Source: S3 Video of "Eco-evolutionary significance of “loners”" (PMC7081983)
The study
The authors grow wild strains of the social amoeba Dictyostelium discoideum, isolated from one site in North Carolina, on bacteria. They wash the food away, plate the starving cells evenly on non-nutrient agar and let them develop. They compare how individual cells take part in aggregation across strains, plated densities and agar concentrations.

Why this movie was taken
It is one of a set of time lapses of two strains (NC28.1 and NC85.2) on 2% or 3% agar. This one shows NC28.1 alone on 2% agar. It is a single panel of unlabelled cells, with no fluorescent marker described, photographed with a DSLR camera on an inverted microscope with a 4x objective. One picture was taken every 5 min. There are 288 frames, about 24 h; the printed clock appears to be hours:minutes, starting at 00:05 and reading 00:00 in the last frame, presumably 24:00. The line along the top appears to be a progress bar. Scale bar 0.3 mm.

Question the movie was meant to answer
How do the plated cells behave and where are they located over time after food is removed?

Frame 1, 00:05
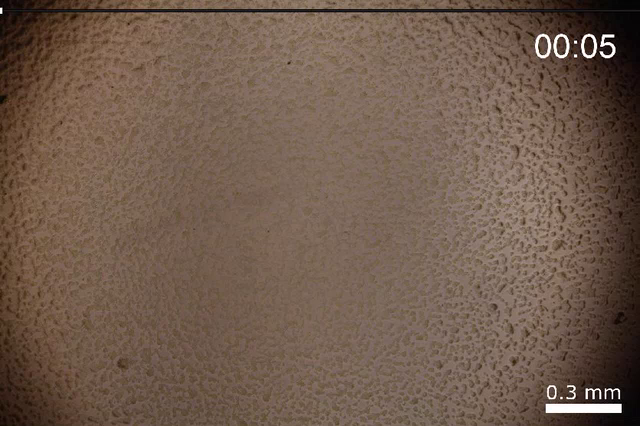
Starved Dictyostelium amoebae are at the start of the switch from solitary feeding to multicellular life, and at this point they still cover the agar as a dispersed lawn. Each cell is an independent predator of bacteria. From other work, losing food makes the cells stop growing and, over several hours, switch on the genes for making, sensing and degrading extracellular cAMP. Some cells then emit pulses, and neighbours relay them and crawl toward the source. Adhesion proteins join the cells into streams and mounds, which become slugs or fruiting bodies in which some cells die as stalk and the rest become spores. Cells that do not join stay behind as loners, able to resume feeding if bacteria return but vulnerable if starvation persists. The movie can show when and where NC28.1 cells gather, and which stay out.

Here the cells lie throughout the field as closely spaced specks and short chains with bare agar between them, and no streams, mounds or territories are visible. Many specks are 20–40 µm across, larger than a typical single amoeba, so they are probably small groups touching after plating. The fainter centre probably reflects uneven lighting of unlabelled cells, rather than fewer cells.

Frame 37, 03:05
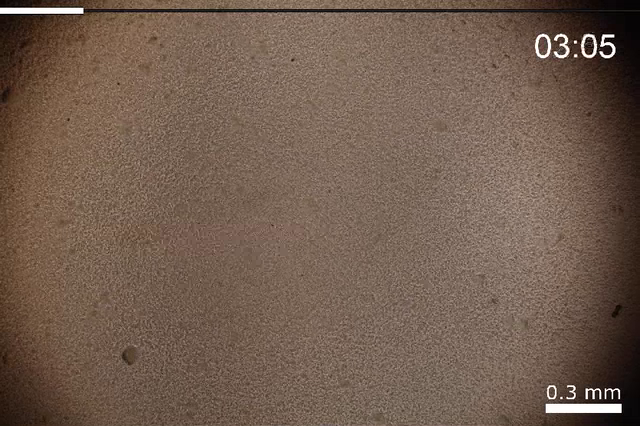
The starving amoebae have left their small clumps and spread into a nearly even layer, so they have moved apart before any gathering. Over the first hour the clumps become more compact and distinct, some probably by merging, while fine specks about the size of single cells start to fill the bare agar between them. Most clumps then shrink and vanish between about 01:05 and 02:35. One body about 60 µm across still persists; it may be a tight clump or debris.

Cells probably crawl out of the clumps as the plating liquid soaks into the agar and they gain traction, perhaps helped by secreted repellents such as AprA, known from other work. Without streams or territories, nothing here shows coordinated cAMP relay, and the genes for it are probably still being switched on. Spreading leaves the cells evenly placed to receive later signals. The opening "dispersed lawn" is better described as a lawn of small clumps.

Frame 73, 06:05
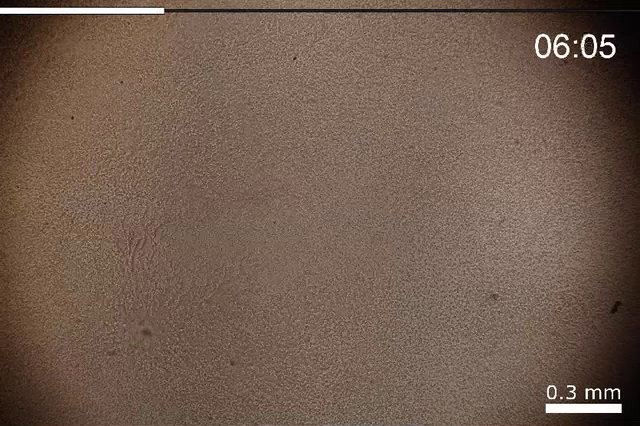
The first NC28.1 amoebae are lining up: by 06:05 one patch of the lawn, about 0.2 mm wide and 0.35 mm long, has turned from even speckle into roughly parallel, wavy files. They appear only after 05:35, following more than two hours of little change, and the rest of the lawn still looks evenly spread. The files are probably early streams, with cells polarised and following one another toward cAMP. That fits the time known from other work for cells to become able to relay cAMP, though a wrinkle in the agar surface could look similar.

The files run toward a small dark spot, which may be a signalling centre, but the cells' direction of travel is not yet clear and no mound has formed. A local start suggests that relay crosses its threshold in one place first. The 60 µm body left at 03:05 fades away by about 05:05, favouring a clump that dispersed over debris, though defocus could contribute.

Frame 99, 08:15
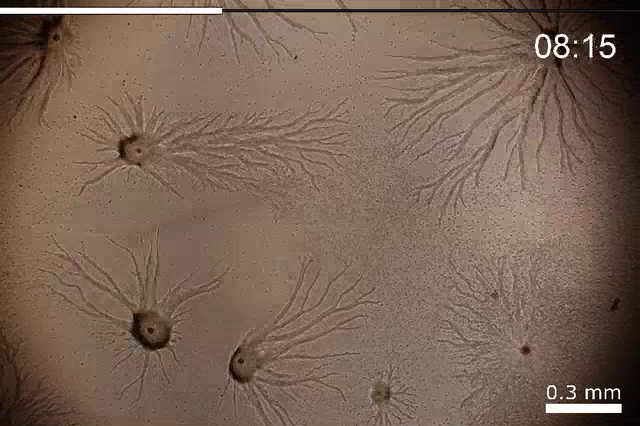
NC28.1 cells have gone from an even lawn to full aggregation, draining through branching streams into separate mounds. A second fan of files joins the first by 06:10–06:15, and from 06:30 files close in around the spot on all sides, so cells are being recruited from every direction; by 06:50 several centres have them. They then merge into fewer, thicker streams whose outer ends draw inward, showing that cells travel toward the centres. This confirms the 06:05 files as early streams and rules out a wrinkle. The spot there became a mound about 0.15 mm wide by 07:55, and a second small spot nearby also became a centre.

Cells are probably relaying cAMP outward while crawling inward, with adhesion holding the streams together. Timing is uneven: another centre's first files appear only around 07:20 and by about 07:30 point to a new small spot, and part of the lawn is still ungathered. Lopsided streams reaching into that reserve suggest that neighbouring centres compete for cells.

Isolated specks stay behind on the cleared agar. Many are probably loners, though stragglers could still join and some may be debris.

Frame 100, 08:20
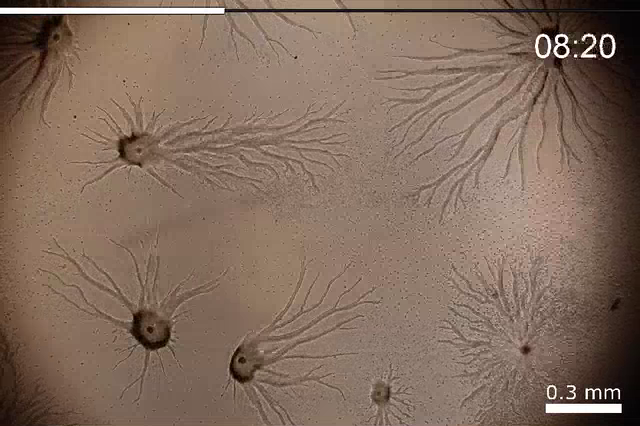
NC28.1 aggregation shows no new step that can be trusted over these 5 min: the late centre keeps recruiting its neighbours while the older territories barely change. Its streams look suddenly distinct and branched, and the lawn above it suddenly thins to isolated specks, but the whole picture sharpens at once, so most of that jump is a video refresh. Streams on the side facing the cleared agar were already in place before 08:15, converging on a still-small core. Cells there are probably polarising and joining head-to-tail as cAMP waves pass outward, so streams form before much of a mound accumulates.

The refreshed view does show how far the lawn between this centre and the large territory above it has been emptied, as expected if cells are drawn into streams on both sides. Most of the large territory's stream tips stay in place. At typical amoeboid speeds of about 10 µm/min, known from other work, cells could have moved some 50 µm, so new recruits probably replace those flowing inward. The specks are candidate loners, but it is too early to tell them from stragglers.

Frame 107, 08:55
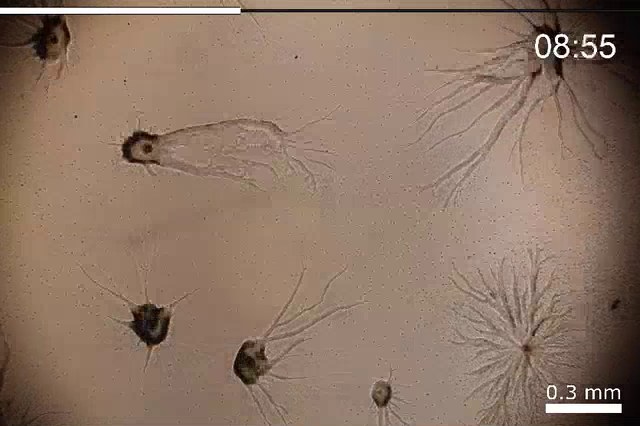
NC28.1 aggregation is passing from recruitment to collection: the undivided lawn between territories is nearly used up, and established streams are draining into their mounds. In the large territory, streams on the already cleared side draw in by up to about 0.2 mm, as expected once cells flowing inward are no longer replaced. Its tips facing the last patch of lawn retreat by only about 20–50 µm, so those streams are probably still collecting a few recruits. In the lopsided territory, the fan of streams fuses into two main borders joined by finer strands, probably because cell–cell adhesion pulls neighbouring files together.

Two mounds darken and become compact, most clearly from about 08:45, suggesting that cells are piling up and tightening. The dark spot within them may be an early tip, but no upright tip is visible. The late centre lags: its streams are cleaner and thicker, yet its core is still tiny.

Scattered specks remain on the cleared agar as the streams retreat past them. That strengthens the case that many are loners, though some may still move in later.

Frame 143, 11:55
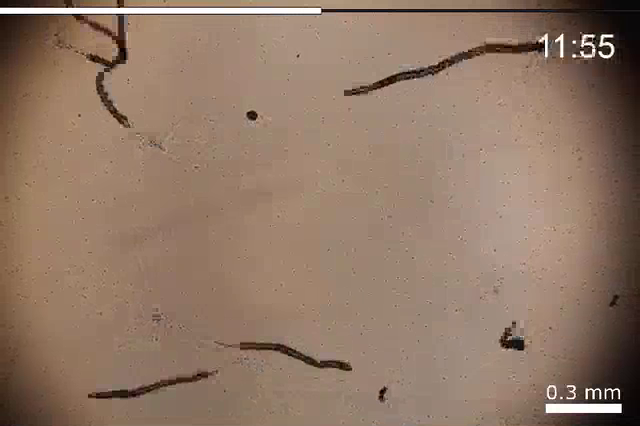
NC28.1 has gone from collecting cells to multicellular migration. Streams drain into compact, dark mounds, most by about 09:55. Fingers emerge from the two lower mounds by 10:05 and from others by 10:25–10:35, and become slugs by 11:25. Tip cells probably organise each finger with cAMP, while prestalk and prespore cells sort; neither is visible here. By 11:55 the lower pair have left their mound sites, moving in opposite directions. One advances roughly 0.2 mm in 30 min, leaving a faint trail (probably slime sheath and shed cells) and specks at its old site.

The lopsided territory loses part of its upper stream, which breaks away and rounds into a separate body about 45 µm wide, showing that not every recruited cell reaches the main mound. Its slug meets a neighbouring slug at about 11:25. From 11:35 two separate fronts leave the meeting point while both rears are drawn up behind, so each tip probably keeps control and the two do not merge into a single slug. The late centre is still at its site, extending only a short projection.

Specks persist across cleared agar long after the streams vanish, making stragglers less likely and loners more so, although some may be debris.

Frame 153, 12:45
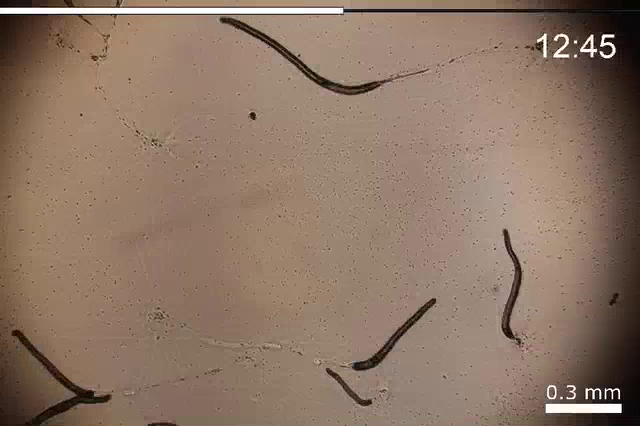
NC28.1 is now mainly migrating as slugs, and even late and small aggregates have made the transition. The upper slug's front and rear both advance about 0.55 mm in 50 min, so it is travelling rather than just stretching. Its tip probably organises the cells behind, while their combined traction moves the body through a secreted slime sheath; the thin trail is probably collapsed sheath and shed cells. Slugs head in different directions, with no sign of a shared cue. The upper-left pair withdraws beyond view.

The late centre lengthens into a slug about 0.45 mm long with its rear still at the mound site, and a small aggregate becomes a thin slug. Near the lower-left edge two slugs meet and form a Y: one has already begun turning aside by 12:10 when a second enters from beyond the edge, and by 12:20 the newcomer's tip touches its flank. They slide past each other side by side, the newcomer's tip emerging along the other's rear.

Many fine specks appear at once at 12:35, surely a video refresh. They suggest that earlier views understated the probable loner population, especially between former territories.

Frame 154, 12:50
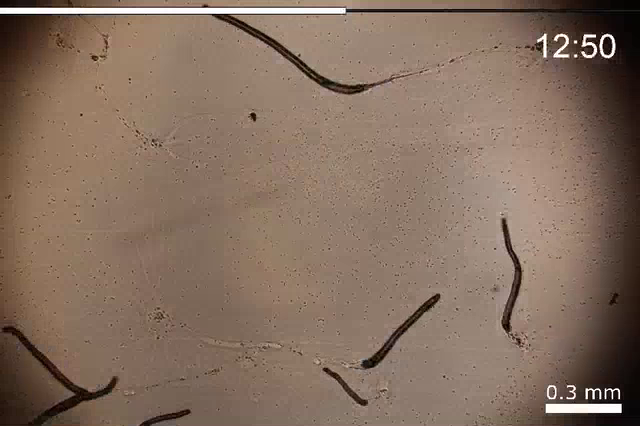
NC28.1 slugs keep migrating independently, and the late centre has now finished becoming one: its rear has pulled about 50 µm off the mound site while its front advances by a similar amount. A tight patch of specks stays behind, probably shed cells in collapsed sheath. The upper slug continues along its course. The smallest slug shifts only about 10 µm, consistent with smaller slugs moving more slowly, as known from other work.

In the lower-left Y, the newcomer's tip swings away from the old trail and lengthens, while the first slug goes on in the opposite direction. Two tips pulling different ways fit a meeting in which each slug keeps its own organiser, and there is no sign yet that either has taken over the other's cells. Another slug extends further into view at the lower edge.

Old mound remnants stay in place as the slugs leave.

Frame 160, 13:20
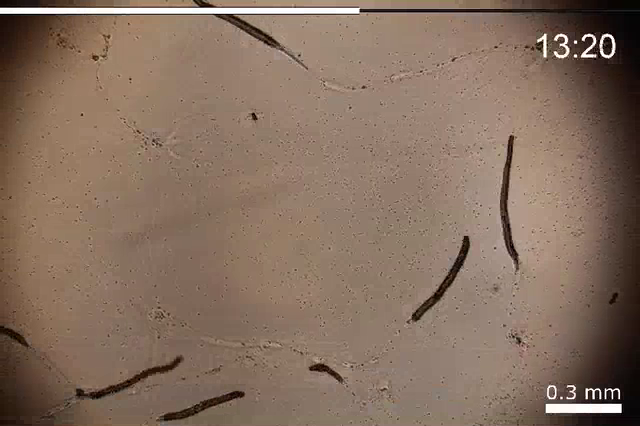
NC28.1 slugs are now in sustained migration, and the two slugs that met at the lower-left Y separate. The first, which came from the inner side, draws its rear off the junction at 13:00–13:05 and leaves toward the upper left; the newcomer pulls its rear in from the lower-left edge and continues to the upper right. Each thus keeps roughly the course its tip had set. They probably stay distinct because each tip keeps organising its own body, though cells could have been exchanged.

The late-centre slug advances about 0.3 mm at its front and 0.25 mm at its rear, lengthening slightly. Its middle neighbour moves about 0.25 mm with little change in length, so traction keeps front and rear in step. The smallest slug gains only about 60 µm at the front while its rear catches up, shortening by roughly a third on reaching an old slug trail. It may be slowing or raising its tip.

Slugs abandon collapsed sheath, and loner candidates remain scattered between the trails, with no visible pickup by passing slugs.

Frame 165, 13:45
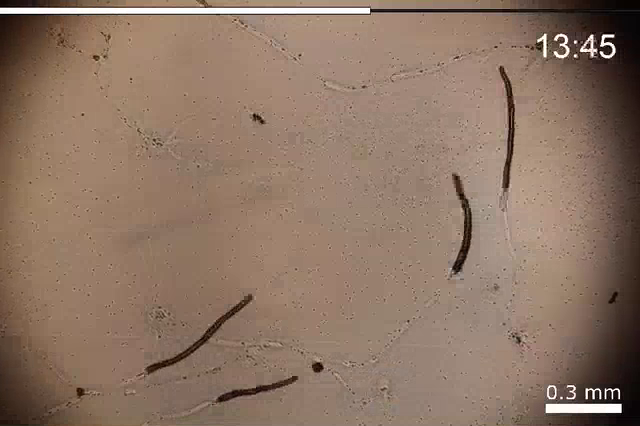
The smallest NC28.1 slug has stopped travelling and gathered itself up. Its front holds nearly still while its rear is drawn in, until by 13:45 it is a round spot about 45 µm wide. This strengthens the earlier suggestion that it was slowing or raising its tip. It is probably standing upright, seen end-on, perhaps entering culmination, since small slugs are known to migrate for less time. It may only be pausing, as no stalk is visible.

The larger slugs keep migrating. The late-centre slug and its middle neighbour each advance about 0.25–0.3 mm. The neighbour's front swings to a new heading from 13:35 while the body follows behind, as expected if the tip steers.

The Y slug heading upper right leaves a compact clump, about 35 µm wide, at the junction, so some cells drop out as a group. They were probably shed from its rear or left over from the meeting. Fewer specks on open agar than on collapsed trails are found where they were 25 min earlier, a first hint that some loner candidates are crawling.

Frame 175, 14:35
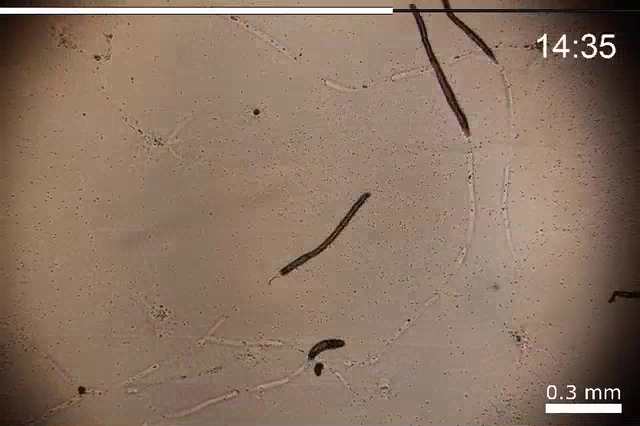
The larger NC28.1 slugs keep cruising, while small bodies increasingly stop and stand. The Y slug heading upper right advances about 0.6 mm front and rear, roughly 12 µm/min. The middle and late-centre slugs move their rears about 0.5 mm, and the middle one stretches from about 0.4 to over 0.5 mm. Both bend toward the same side, the late-centre slug first. This hints at a shared local cue, though the Y slug holds a different heading.

The lower slug slows on reaching the rounded smallest slug. Its rear keeps coming, roughly halving its length by 14:10; it probably lifts its tip. It then curves past, still short, with no clear fusion. The rounded body stays put, favouring an upright stance over a brief pause, but later looks leaning or nudged. No stalk is visible.

Another small body, in the upper field, also condenses to a round spot by 14:00. At the right edge a slug enters from outside by about 14:10 and reaches a dark fragment that has lain there since the start; this is debris, so no second slug is involved. Loner candidates remain scattered.

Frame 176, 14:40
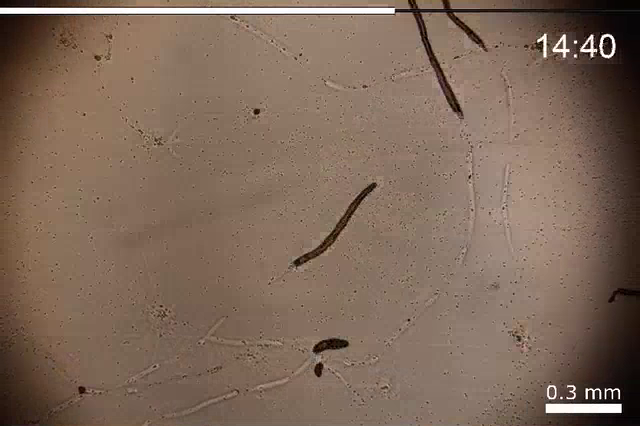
NC28.1's long slugs keep cruising, while the short bodies barely advance. The middle slug's rear gains about 80 µm in 5 min, roughly 16 µm/min, and the late-centre slug's rear about 50 µm. Both fronts are out of view, so rear speed alone cannot show whether these slugs are stretching. The Y slug's rear gains about 65 µm and its front about 45 µm, so it shortens slightly, probably because traction is not perfectly matched along the body.

The contracted lower slug creeps only about 15–30 µm past the round body. The gap between them is now clearer and the round body stays put, which argues against fusion. The slow pace fits the link between slug length and speed known from other work, though a partly lifted tip would also reduce traction.

The right-edge slug stays against the fragment of debris, bending around it without moving on, and the round upper-field body hardly changes. Fresh sheath trails extend behind the moving slugs.

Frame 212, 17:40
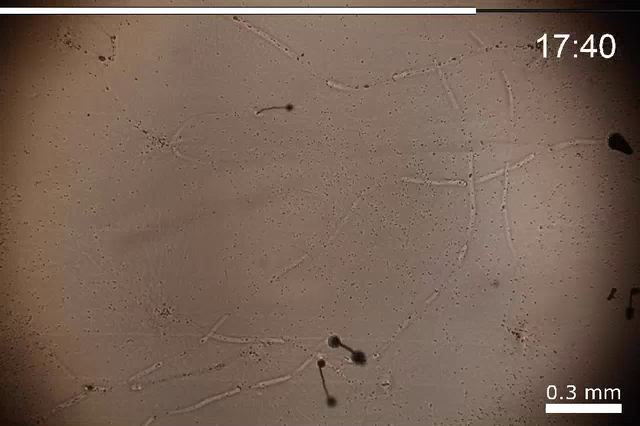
NC28.1 has switched from migration to culmination, with smaller bodies starting before the largest remaining slug. The round body confirms its upright stance: a head pinches away from its base from about 15:05, and a stalk shows between them by 15:15 and lengthens to about 0.16 mm in this view. The round upper-field body also raises a leaning stalk. The contracted lower slug stands by 15:10 and extends its own, so the two lower bodies did not fuse. Inside, prestalk cells are probably entering a cellulose tube, swelling and dying, while prespore cells ride upward; the dark bases are probably basal discs.

The Y slug turns and travels about 0.35 mm in 30 min until roughly 16:10. Its front then nearly halts as its rear catches up; it rounds by 16:55 and leans by 17:40, without a visible stalk. The right-edge slug backs off the debris, rounds by 15:20 and forms a stalk.

The other two large slugs leave view, fates unknown. Loner candidates wander over the open agar: about a fifth still lie within 6 µm of their place after 30 min, against two-thirds of marks on an old trail. Many must therefore be living amoebae, excluded from these fruiting bodies.

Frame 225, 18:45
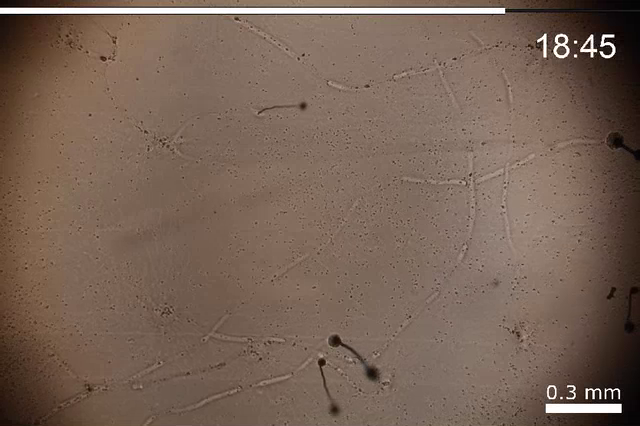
NC28.1 culmination now includes the largest remaining body, the Y slug. At 17:40 it only leaned; by about 18:15 its head pulls away from a broad base, and by 18:45 a narrow stalk joins that base to a head beyond view. It confirms that the halt near 16:10 led into culmination, roughly two hours before a stalk showed.

The other fruiting bodies keep lengthening while their bases stay fixed. In this view, the contracted lower slug's stalk grows from about 0.11 to 0.19 mm, and those of the upper-field and right-edge bodies each gain about 55 µm. The earliest starter gains only about 35 µm, so its prestalk supply may be running out, although tilt also alters apparent length. Prestalk cells probably keep entering the top of each tube, swelling with vacuoles and lifting the prespore cells.

Loner candidates and abandoned slug trails remain on the agar, with no visible regathering.

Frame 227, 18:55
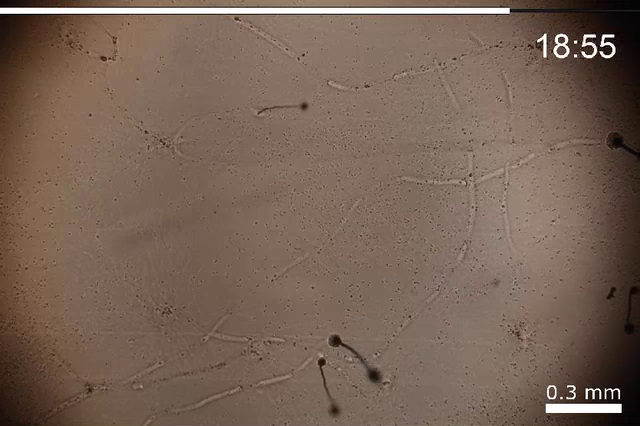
NC28.1 culmination continues at a slow, steady pace, with no new body starting. The contracted lower slug's fruiting body gains most: its head moves roughly 10 µm farther from its fixed base in 10 min, the same rate of a little over 1 µm/min it kept over the previous hour. Such a constant rate fits prestalk cells feeding into the tube one after another, each swelling behind the last and lifting the prespore mass.

The Y slug's stalk also keeps extending: the thickening where it left view at 18:45, probably the lower edge of its head, has given way to narrow stalk, while the broad base holds its place. The upper-field and right-edge heads shift only about 5 µm, near the limit of what can be measured. The earliest starter shows no clear gain, which fits the slowdown suggested earlier but is too brief a test to confirm it.

Marks on old sheath trails keep their places, but only about a third of specks on open agar stay within 6 µm, as expected of loners still crawling singly.

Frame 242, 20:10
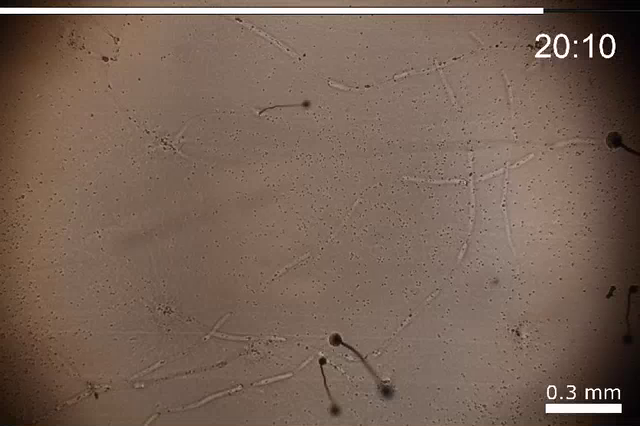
NC28.1 fruiting bodies are now finishing culmination one by one. The earliest starter gains no measurable length in 75 min, which settles the slowdown suspected earlier: it has probably fed its last prestalk cells into the tube. The upper-field body adds 10 µm at most, after some 50 µm in the hour or so to 18:45, so it is close to stopping too.

The contracted lower slug's fruiting body still climbs, from about 0.20 to 0.29 mm in this view, at close to 1 µm/min. It probably has a larger prestalk supply. The right-edge head gains roughly 45 µm. Tilt affects all these lengths. The Y slug's base stays fixed, but its head remains out of view, so its progress is unknown.

The small clump left where the two slugs met now culminates on its own: its head draws away from about 19:05 and by 20:10 sits on a thin stalk about 40 µm long. Cells dropped as a group can evidently still sort out a stalk and a head without the slug they came from.

Loner candidates keep wandering singly, with no new aggregation.

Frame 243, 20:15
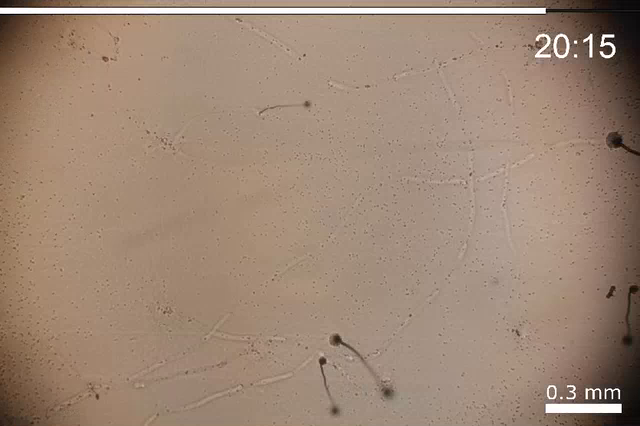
NC28.1's fruiting bodies show no new step in these 5 min; culmination is still winding down. The heads of the contracted lower slug and the right-edge body sit perhaps 5 µm farther from their bases. That is near the measurement limit, but for the lower body it matches the roughly 1 µm/min it has kept up, so its prestalk cells are probably still entering the tube and swelling. The earliest starter does not measurably lengthen, as expected if its prestalk supply is spent, and the upper-field body changes too little to tell whether it has stopped. The Y slug's base stays fixed, with its head still out of view.

The loner candidates and collapsed sheath trails look fainter only because the whole picture brightens and loses contrast, so this is not evidence of cell death or sheath breakdown. In the clearest areas the specks keep their scattered pattern, with no regathering and no sign that they are joining the finished bodies.

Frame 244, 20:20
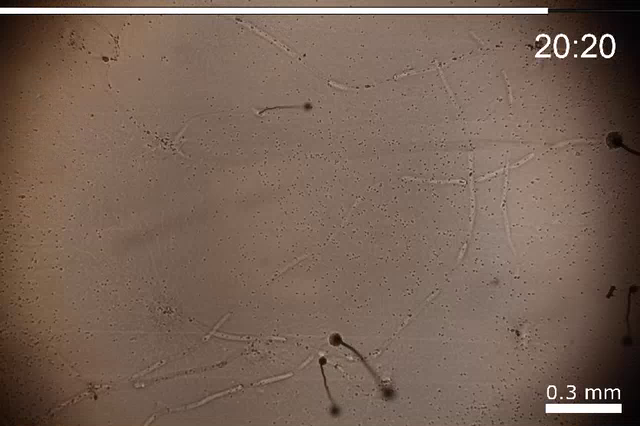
NC28.1 takes no new developmental step in these 5 min: its fruiting bodies are nearly built, and the cells left out of them stay out. The contracted lower slug's head sits about 5 µm farther from its base, for the second picture in a row. Each gain is near the measurement limit, but together they fit its steady 1 µm/min, so its prestalk cells are probably still entering the tube. The earliest starter does not lengthen. The upper-field head shifts roughly 10 µm sideways while its stalk keeps about the same length, so the thin stalk probably swayed rather than grew. The Y slug's base stays fixed, its head still beyond view.

The picture darkens and regains contrast, and the loner candidates and sheath trails reappear crisply, confirming that their fading at 20:15 was optical. Compared with 20:10, marks on the trail are mostly where they were, but only about a third of specks on open agar lie within 6 µm of their old places. The loners are therefore still crawling in short, undirected steps, which favours living cells over debris.

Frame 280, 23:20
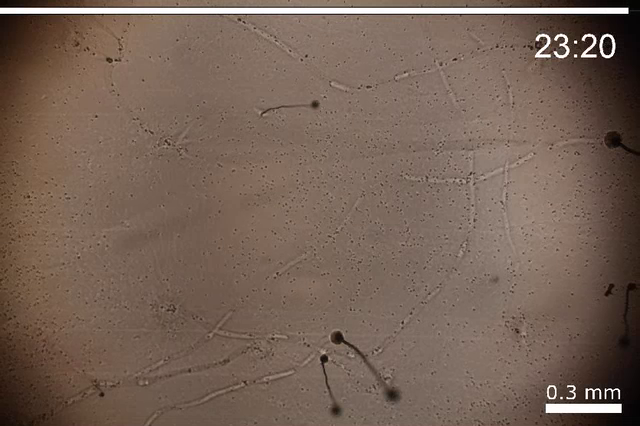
NC28.1 has essentially finished culmination: the last large body visibly lengthening, made by the contracted lower slug, now stalls. Its stalk grows only from about 0.30 to 0.31 mm in 3 h, mostly before about 20:50, whereas its earlier 1 µm/min would have added 180 µm. Its prestalk cells have probably been used up, so no more enter the tube to swell and lift the head. The earliest starter gains almost nothing, and the right-edge body perhaps 10 µm. The upper-field head drifts about 30 µm, mostly after 22:50, wobbling between pictures; this looks more like swaying than renewed growth. The Y slug's base holds, its head out of view. The miniature fruiting body at the old meeting point also stops, its round head about 20 µm wide on a stalk of about 45 µm.

Inside the heads, prespore cells have probably become dormant spores, but this is not visible. On the cleared agar the loners go on crawling: after an hour fewer than a fifth are within 6 µm of their old places, against six in ten marks on a trail. Yet they form no streams or mounds. From other work, displacement over 1–2 h is used to tell live non-aggregating cells from dead ones [PMC4184345].

